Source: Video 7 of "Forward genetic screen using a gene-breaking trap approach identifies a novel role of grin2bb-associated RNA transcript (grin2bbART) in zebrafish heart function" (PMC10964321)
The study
The authors work on a zebrafish line from a gene-breaking transposon screen, with the insertion in intron 2 of grin2bb (an NMDA receptor subunit gene), and ask what this locus does in heart function.

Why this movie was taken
It appears to belong to the test of the protein-coding gene. Wild-type embryos were injected at the one-cell stage with a translation-blocking (ATG) morpholino against grin2bb, 3 or 6 nL of a 100 µM solution; the dose for this animal is not stated. One live animal at 3 days post fertilization is shown in a single panel, apparently in plain transmitted light, with no fluorescent marker. No structures are labelled. Frame interval, playback speed and scale are not given, and many frames are duplicates.

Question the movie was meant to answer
What do the heart and its beating look like in an animal injected with this morpholino?

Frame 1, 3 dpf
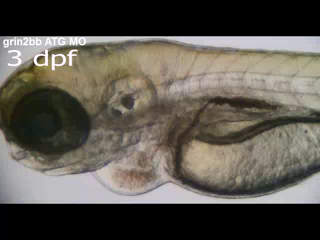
The heart of this 3-day-old zebrafish is a two-chambered pump lying in the pericardial sac between the jaw and the yolk. In zebrafish generally, venous blood enters the atrium, crosses the atrioventricular canal to the ventricle and leaves through the bulbus arteriosus toward the gills. Pacemaker cells at the venous inlet start each beat, current spreads through gap junctions, and calcium entry drives contraction; this rhythm does not require nerves.

The morpholino should block ribosomes from starting on grin2bb mRNA, reducing an NMDA receptor subunit best known from neurons. The test is whether losing that protein disturbs the heart, but nothing here reports how complete the knockdown is.

The heart contains blood, since haemoglobin tints a broad ventral patch, probably the ventricle, and a smaller patch above it may be the atrium; the chamber walls are not resolved. The pericardium bulges below the body and leaves a clear margin around the blood, compatible with mild fluid accumulation, though without a control this is uncertain. The pigmented eye, otoliths in the ear, orderly trunk segments and straight notochord argue against gross developmental failure. One frame cannot show rate, rhythm or contractile strength.

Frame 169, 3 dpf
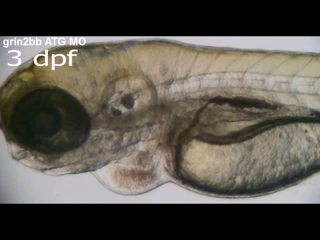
The heart is beating, and beating steadily. Nine beats follow one another, each 18 to 20 movie frames after the last, so the pacemaker is firing at an even rate and excitation-driven, calcium-dependent contraction works in this injected animal. The otoliths, eye and yolk stay in place, so this is local cardiac movement rather than movement of the whole fish.

In each beat the upper region briefly broadens and pales while the ventral blood gathers into a dense band along its top. For the rest of the cycle the upper region is smaller and denser and the ventral blood is loose and even. Both regions therefore change once per beat, as two linked chambers would, or as one chamber moving the blood beside it.

The ventral blood never clears. A ventricle that ejects only part of its contents could look like this, but so could red cells pooled in the pericardial sac and rocked by the heart, so my earlier label of ventricle is less secure. The pericardial bulge does not visibly grow.

The spacing of beats is even, but without a time base it cannot be turned into beats per minute, and any weakness cannot be tied to grin2bb loss without a control.

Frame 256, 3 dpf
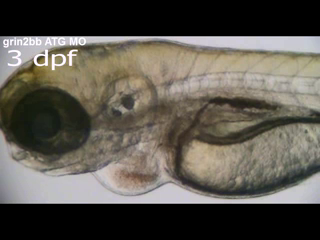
The heart keeps cycling, and its two blood-filled regions change together in every beat. When the upper region is compact and dense, the ventral blood is spread out and grainy; when it pales and broadens, the ventral blood gathers into a dark band along its upper edge. This happens in each of five beats, about 19 to 21 movie frames apart, so the rhythm stays close to regular. A fixed one-to-one pairing is what atrium and ventricle would show if atrioventricular conduction works in this injected animal. One moving chamber pushing or tilting the blood beside it could produce the same pattern, and the walls are too faint to decide.

The ventral blood changes in density and shape but again never clears. Incomplete ejection remains possible, as do red cells pooled outside the chamber. Blood crossing the valve, forward or backward, cannot be followed.

The pericardial outline stays constant, so the fluid margin does not change measurably over these beats.

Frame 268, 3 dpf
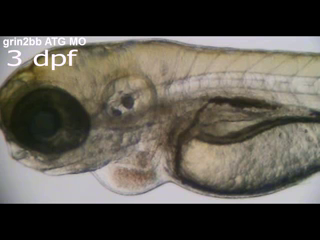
The heart runs from the height of one beat back to its resting shape. The upper region starts broad and pale, pressed against the ventral blood, then draws in and darkens over several steps until it is a compact body separated from that blood by a clear strip. Meanwhile the dense band along the top of the ventral blood loosens into an even, grainy spread.

This return takes about nine movie frames, whereas the broadening in earlier beats is over in three or four. Heart muscle usually shortens faster than it settles, so the slow part shown here is probably relaxation, and the swift broadening with its ventral band is the active part of the beat. The upper chamber's gradual darkening would then be red cells collecting in it again, rather than a squeeze that concentrates them.

The ventral band loosening fits a ventricle letting go after contraction, or blood that is no longer pressed from above. The lower margin of the ventral blood barely moves, which fits blood pooled in the pericardium or a weakly emptying, distended chamber. Neither is proven.

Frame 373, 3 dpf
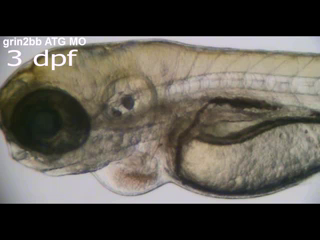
The heart goes through six more beats, and the order of events within a beat becomes clearer. From its resting, compact state the upper region gathers into its smallest and darkest rounded patch for a moment; almost at once it turns broad and pale, and the ventral blood packs into a dark band along its top. The band then loosens and the upper region settles back. A brief atrial squeeze followed by ventricular contraction would produce this order: the contracting ventricle pulls the atrioventricular junction down and opens the atrium, which widens as it refills. The chamber walls are not resolved, so this remains probable rather than shown.

The broad state is pale although red cells are available. Thinning of the contents over a larger area explains this without a shortage of cells.

Beat spacing varies a little more than before, from 17 to 22 movie frames, so the pacemaker's rhythm is slightly uneven. The ventral blood again fails to clear, still consistent with pooling or weak ejection.

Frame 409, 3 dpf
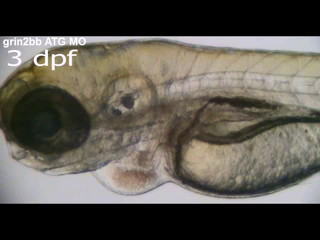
The heart relaxes from one beat, makes one more and relaxes again. The upper region starts broad, settles to its compact resting state, darkens for an instant into a dense patch and springs out broad and pale, then slowly draws in and stays compact to the end. The ventral band is dense at each broad state and loosens as the heart settles. The swift outward change and slow return repeat the pattern of the earlier beats, so the slow narrowing is again better read as relaxation than as contraction.

The compact body lies toward the rear and top of the pericardium, where the venous inlet normally lies, so it is probably the atrium, but no valve or outflow tract is visible to confirm this. It ends dark, as expected of a chamber collecting red cells before the next beat.

The ventral blood is redistributed without being emptied, and its lower margin hardly moves. A weakly ejecting ventricle remains possible; so does a passive pool rocked by the beating chamber. Pericardial shape is unchanged, and neither forward flow nor an effect of grin2bb loss is shown.

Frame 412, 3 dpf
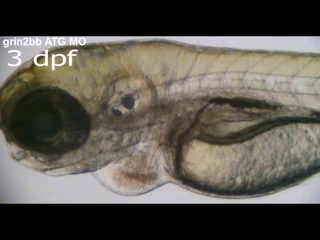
The heart starts another beat. Within three movie frames it goes from a compact, dark upper body set apart by a clear strip to a broad, grainy region resting on the ventral blood. That region keeps a speckled red-cell tint, so the paling may mostly be dilution over a larger area.

At the same time the upper border of the ventral blood moves down and condenses into a dark band. The change takes about a seventh of a cycle, which is fast for slow inflow from the veins. Contraction of a ventricle fits better: in hearts generally it draws the atrioventricular junction toward the ventricle and helps the atrium fill. An atrium swelling onto the blood below could still add to it.

This beat comes about 23 movie frames after the previous one, the longest gap so far, so the pacemaker has slowed slightly. The lower margin of the ventral blood stays put and much blood remains, so any ejection appears incomplete, and a pool outside the chamber is still possible. The pericardial outline is unchanged.

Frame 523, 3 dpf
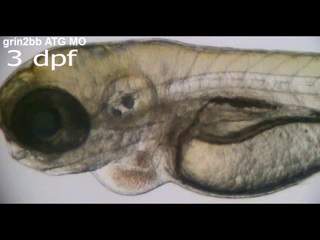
The heart slows, and its next beat fails to arrive. Three beats follow the first about 19 to 21 movie frames apart. The fifth comes late, after about 27 frames, and its change of shape looks smaller: the upper chamber, probably the atrium, stays narrow and rather pale while the ventral blood condenses into a dark band along its upper edge.

That band forming under a narrow upper chamber is hard to explain by swelling pressing from above. A ventricle contracting by its own force is a better fit, so the impulse probably still reaches it on this last beat.

The ventral blood then loosens into an even, grainy spread and the clear strip opens. The atrium stays compact and begins to darken, so both chambers are relaxed and venous blood is probably collecting. By the end slightly more than one usual interval has passed without another beat. A lengthening gap before silence points to the pacemaker, or the path out of it, rather than to failing muscle, though the muscle cannot be excluded. The pericardial outline is unchanged.

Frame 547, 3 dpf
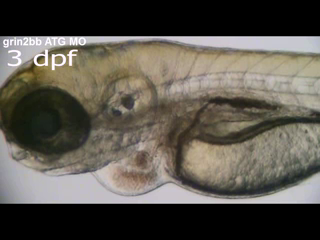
The heart stands still. No beat occurs in this interval, and more than two usual beat intervals have now passed since the last one. The upper chamber, probably the atrium, never springs out broad and pale, and the ventral blood stays evenly grainy beneath a clear strip with no dense band. Both chambers are therefore silent together. A block between atrium and ventricle would leave the atrium beating, so the failure lies earlier: the pacemaker has probably stopped firing or its impulse no longer reaches the atrium.

Blood still arrives. The atrium grows rounder and steadily darker without being squeezed, and dark specks, probably red cells, appear beside it toward the venous inlet. Blood left in the arteries under pressure would keep draining through the veins into a relaxed atrium for a while after the last beat.

This resting heart also shows what relaxation looks like here: compact upper body, clear strip and loose ventral blood. The compact state that fills most of each beat is thus mainly relaxation and filling, not sustained contraction. The pericardial outline is unchanged.

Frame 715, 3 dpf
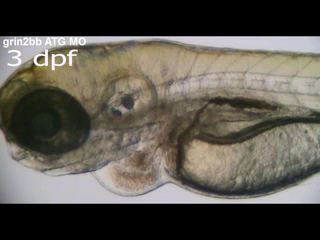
The heart remains stopped while its veins fill it. This interval would have held eight or nine beats at the earlier rate, and none occurs: neither chamber twitches, and no isolated ventricular beat or quivering appears. A backup pacemaker lower in the heart has therefore not taken over.

The atrium enlarges slowly and in one direction, its dark area growing by about a fifth while it keeps its tint. Red cells also lie in the space between atrium and inlet. This is passive filling of relaxed muscle by venous blood, fast at first and slower later, as pressure in veins and atrium becomes more equal.

The tissue in front of the yolk, where the large veins return to the heart, takes on a stronger red-cell tint, and the yolk's front edge is pushed back a little. Blood is thus backing up in the veins because nothing pumps it on. The clear strip persists and the ventral blood stays loose and even, so ventricular contraction is absent. The pericardial outline hardly changes.

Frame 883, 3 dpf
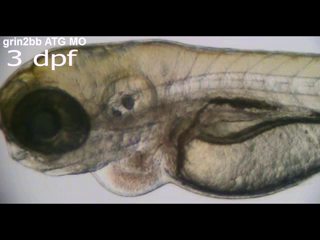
The heart is still at a standstill, now for about twenty of its earlier beat intervals. The atrium neither empties nor contracts: it stays large, dark and full, and enlarges only slightly. The ventral blood stays evenly grainy beneath the clear strip. Filling has nearly levelled off, as expected when flow has stopped and pressure has evened out between arteries, veins and heart.

The strong red-cell tint along the front of the yolk persists, and the yolk edge moves back a little further. With no beat to clear it, this is venous congestion behind a stopped heart.

Arrest of both chambers without damage to the chambers themselves resembles pacemaker failure: zebrafish lacking Isl1, a marker of pacemaker cells at the venous inlet, often lose atrial and ventricular contraction for 10 to 20 seconds at 3 to 4 days (PMC3473062). A blocked exit from the pacemaker would look the same here. Slowing by the vagus nerve is less likely, since its control of heart rate is first detected at about 5 days in zebrafish (PMC13200724). Neither cause is measured in this movie.

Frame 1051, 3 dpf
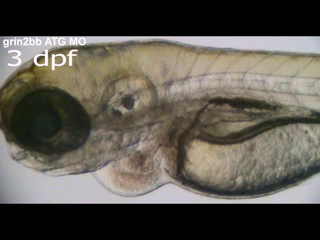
The heart stays arrested through this whole interval, and more than twenty-eight earlier beat intervals have passed since its last beat. The atrium does not relax or refill in cycles; it is already relaxed and distended, and its size and dark tint have reached a plateau. Its speckled contents and the red cells beside the inlet remain in place, so very little blood is moving.

The veins before the yolk remain engorged, with a tint as strong as earlier in the arrest and the yolk edge pushed back slightly further. The ventral blood stays loose and even, with the clear strip above it. It covers a slightly wider area than when the heart was beating, which suggests a little passive filling of the relaxed ventricle or spreading of pooled cells.

The muscle is not shown to be unable to contract; it is simply not being activated. An uninterrupted silence of this length, without slow escape beats, means that no cells elsewhere in the heart are pacing it either. The gut, yolk and pericardial outline stay almost still. A single animal cannot show whether grin2bb loss caused the arrest.

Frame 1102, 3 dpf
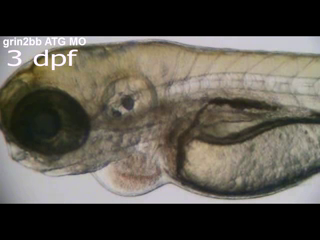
The heart starts beating again. After a silence of about 570 movie frames, some 29 of its earlier beat intervals, the full, dark atrium suddenly draws into a smaller patch and the ventral blood packs into a curved band beneath it. Two more beats follow, about 18 and then 15 frames apart. The first beat already involves both regions, so as soon as an impulse is generated it reaches atrium and, probably, ventricle; atrioventricular conduction appears to have been available throughout.

The abrupt return of coordinated beats argues that the muscle stayed excitable and that the fault lay in starting or releasing the impulse. The movie does not show what restarted it. Stretch of the overfilled inlet region is one possible trigger, but this is a guess.

The atrium grows paler with each beat, so the blood that collected during the arrest is being moved on. The vein in front of the yolk is still swollen. At the end the heart is at the height of the third beat, with a broad atrium and the band cupped around its lower border. The ventral blood never clears and the pericardial outline is unchanged.

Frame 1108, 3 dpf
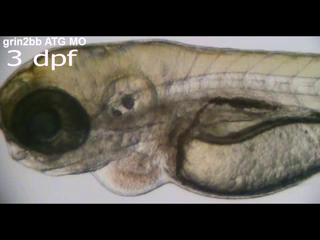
The heart relaxes after its third beat since the restart. The broad, speckled atrium draws in from the venous side and becomes a smaller, darker patch, while a clear space opens between it and the front of the yolk. During the arrest the resting heart had a dense atrium, a clear strip and loose ventral blood, so this slower change is a return toward rest rather than a new atrial contraction.

The ventral band fades and loosens, losing the end that rose toward the venous side, and the blood becomes grainier. A ventricle relaxing and beginning to receive atrial blood would do this, but so would a pool spreading as pressure from above is released. The band is still present when the atrium has already narrowed, so direct pressing alone explains it less well.

No cells can be followed across a valve. The lower edge of the ventral blood and the pericardial outline hold still, so incomplete ejection stays possible but unproven.

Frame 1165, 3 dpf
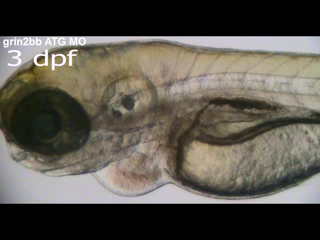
The heart beats four times, and faster than before the arrest. Beats now come about 15 movie frames apart instead of 19, roughly 30 percent quicker if playback is even, so the pacemaker has rebounded above its earlier rate. One plausible cause is stretch of the inlet by congested blood, because in most animals tested stretching the sinus node speeds it (PMC7388775). A pacemaker rate that was already unstable is another.

The renewed pumping clears the backlog. The atrium's dark area falls back to its size before the arrest, the tint before the yolk weakens and the yolk edge moves forward again. This drainage is the clearest sign that the beats move blood on from the veins, even though no single cell is followed.

In each beat the atrium springs out broad and pale as the ventral blood forms its band, then settles to a smaller body. Toward the end the ventral blood stays concentrated along its top after the atrium has narrowed, which fits a ventricle with its own timing better than passive pressing. The ventral blood does not clear and the pericardial outline holds.

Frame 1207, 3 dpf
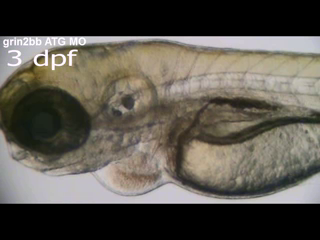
The heart completes three quick beats, about 15 movie frames apart, and ends at the height of the third. The atrium springs from a small, dense resting body to a broad, pale, speckled one each time, then settles again; its tint returns toward the venous side between beats, as expected if red cells enter from the inlet. The repeated widening and narrowing is this rapid succession of beats, not one slow filling.

The ventral blood is loosest when the atrium is compact and gathers into its sharpest, cupped band when the atrium is broadest. A distinct band is also present when the atrium is narrow and dark just before broadening, and again while it is settling. A ventricle with its own contraction explains this better than simple pressing, although a pool that shifts slowly could produce it.

The engorged vein before the yolk continues to shrink, so the faster rhythm is still draining the blood that collected during the arrest. The ventral blood never clears and its lower margin hardly moves, so how much each beat ejects is not shown. The pericardial outline is unchanged.

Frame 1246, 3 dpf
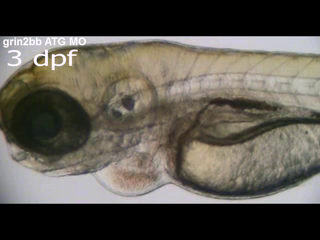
The heart relaxes from one beat, makes two more about 15 movie frames apart, and ends at rest. The fast, even rhythm that followed the arrest is thus being maintained, and each impulse involves both heart regions. The broad, pale atrium narrows to a denser body after every beat, and by the end it is compact with its red-cell tint restored, as in the resting and filling heart.

The ventral blood forms its sharpest band at the broad states and ends loose and grainy. A band is still present while the atrium is already narrow, both after a beat and just before the next. Its recurrence makes simple pressing less sufficient as an explanation, although a pool that settles slowly after being pushed could lag in the same way.

The lower margin of the ventral blood barely moves and the pericardial outline is unchanged. Two linked chambers are the better reading, but blood crossing the valve or leaving the heart is still not visible, so pumping strength stays unknown.

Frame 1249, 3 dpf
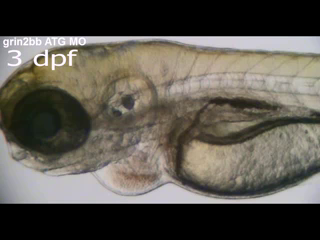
The heart fires another beat on time. Within three movie frames the compact upper body, probably the atrium, gives way to a broad, paler, speckled region that reaches toward the jaw and meets the ventral blood. A faint red-cell tint runs through it, so the paling probably reflects the same kind of contents spread over a larger area rather than loss of red cells.

The ventral blood, loose and grainy before, gathers into a dark band that sags beneath the atrium. The change is far faster than the passive filling seen while the heart stood still, when the atrium widened slowly, stayed dark and kept the clear strip beneath it. Ventricular contraction that pulls the junction down and opens the atrium is therefore the likely cause, though the atrium may also press on the blood below. The blood's lower margin and the pericardial outline are unchanged, and ejection is still not shown.

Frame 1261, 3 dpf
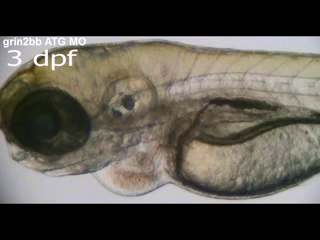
The heart relaxes after a beat. The broad, speckled atrium draws away from the front of the yolk, becomes a darker, smaller patch and ends compact above a clear strip. The same arrangement held while the heart stood still, so it marks rest and filling; a fresh atrial contraction is not needed to explain the narrowing.

The ventral blood keeps its dense upper band after the atrium has begun to narrow, and only later loosens into a more even, grainy spread with a thin upper border. A ventricle that relaxes a little after the atrium starts to settle would behave this way. The same lag has accompanied several beats, which makes simple pressing less likely, though a slowly settling pool could still produce it.

The lower margin of the blood and the pericardial outline do not change. The full sequence of beat and relaxation fits within about 15 movie frames, so the heart is still running faster than before its arrest. Forward ejection is not shown.

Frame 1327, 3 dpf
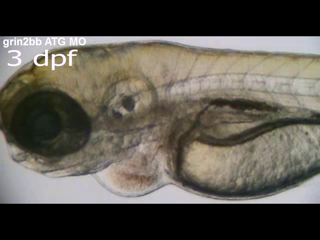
The heart makes five beats in close, even succession, 15 movie frames apart, and ends just after the fifth. Beat spacing varies by less than one frame, so the pacemaker now runs steadily at its faster rate with no sign of another gap. In each beat the compact atrium springs into a broad, pale region resting on the ventral blood, then settles back to a denser body.

The ventral blood packs into its dense band as the atrium broadens, holds it while the atrium begins to narrow, and becomes evenly grainy only as the heart comes to rest. Each beat thus pairs both regions one to one, which suggests that atrioventricular conduction is working. A slowly settling pool could imitate the lag of the band but would not set its regular return.

The vein before the yolk has lost most of its extra tint, so the congestion left by the arrest has largely been cleared. Much blood remains in the ventral region throughout and the pericardial outline holds, so the size of each ejection is still not shown.

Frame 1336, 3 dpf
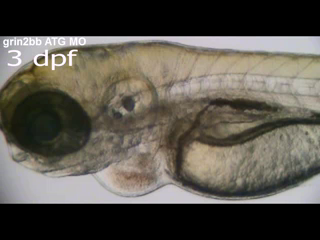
The heart relaxes from its latest beat. The broad, speckled atrium pulls away from the front of the yolk, becomes a narrow patch and ends as a somewhat denser body above a paler strip. That final darkening comes with little further narrowing, so returning red cells are the likeliest cause, as when the resting atrium darkened after the last beat before the arrest.

The ventral blood lags: its band softens and loses the part that sagged toward the venous side, but a concentrated upper border remains even when the atrium is small. A ventricle only beginning to relax would look like this, and so would a pool settling slowly. The even, grainy state is not reached here.

The lower margin of the blood and the pericardial outline hold nearly still. The yolk's front edge has not quite returned to where it lay before the arrest, so the veins may still be slightly full. The next beat is not yet due, so this interval neither confirms nor interrupts the restored rhythm.

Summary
The heart of this injected animal beats, stops for a long time, and starts again. All frames carry the same stamp, 3 dpf, so intervals can be counted in movie frames but not in seconds. Before the arrest 25 beats come about 19 frames apart, with slightly longer gaps toward the end. A late, weaker-looking beat follows after about 27 frames, and then nothing happens for about 570 frames, some 29 beat intervals. Both chambers are silent together, with no escape beats and no quivering.

During the arrest the upper chamber, probably the atrium, slowly fills with red cells and its dark area nearly doubles. The veins in front of the yolk become engorged and push the yolk edge back. Beating then returns abruptly, involving both heart regions from the first beat, and settles at about 15 frames per beat, roughly 30 percent faster than before if playback is even. The atrium returns to its former size within a few beats and the venous congestion mostly drains.

In each beat the upper body gathers briefly into a dense patch, then springs out broad and pale as the ventral blood, probably in the ventricle, packs into a dark band; both settle more slowly. The standstill shows that a compact upper body above loose ventral blood is the resting state. The ventral blood never clears. The eye, trunk and most of the yolk hold nearly still.

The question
The movie answers this clearly for rhythm: the heart is capable of coordinated beating but undergoes a prolonged arrest of atrium and ventricle together. That pattern points to failure of the pacemaker at the venous inlet, or of its impulse to leave, rather than atrioventricular block. The pericardium bulges below the body, compatible with mild oedema. Beats per minute, the length of the arrest in seconds and ejected volume remain unknown.

No control of this age is shown in this movie. In another recording from the study, of older fish, a +/+ larva beats without a gap while the -/- larva beside it has similar long arrests and a swollen pericardium. The injected animal thus resembles the mutant, but one animal and no measure of knockdown cannot prove that lost grin2bb protein is the cause. Zebrafish lacking both grin2B genes survive and are fertile (PMC9502958), so specificity needs testing.

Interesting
1. Both chambers stop and restart together. The pacemaker may cease firing, or its impulse may be blocked before reaching the atrium. Zebrafish lacking Isl1 show similar silences of 10 to 20 seconds at 3 to 4 days (PMC3473062). I am confident in the arrest and less so in the site. Optical mapping of voltage or calcium at the venous inlet during a silence would separate the two.

2. The heart comes back faster than it left. Stretch of the overfilled inlet could speed the pacemaker, as it does in most animals tested (PMC7388775), or the pacemaker may swing between fast and silent states. I am fairly confident in the change of rate, since the frame spacing is consistent, and unsure of the cause. Pacing or inlet loading at a known frame rate would test it.

3. Venous blood backs up during the arrest and drains afterwards. This shows that the restored beats move blood on from the veins, although the ventral blood never clears and the ejected fraction is unknown. High-speed imaging of labelled red cells and myocardium (gata1:dsRed with myl7:GFP), with control morpholino and rescue by morpholino-resistant grin2bb mRNA, would measure output and specificity.

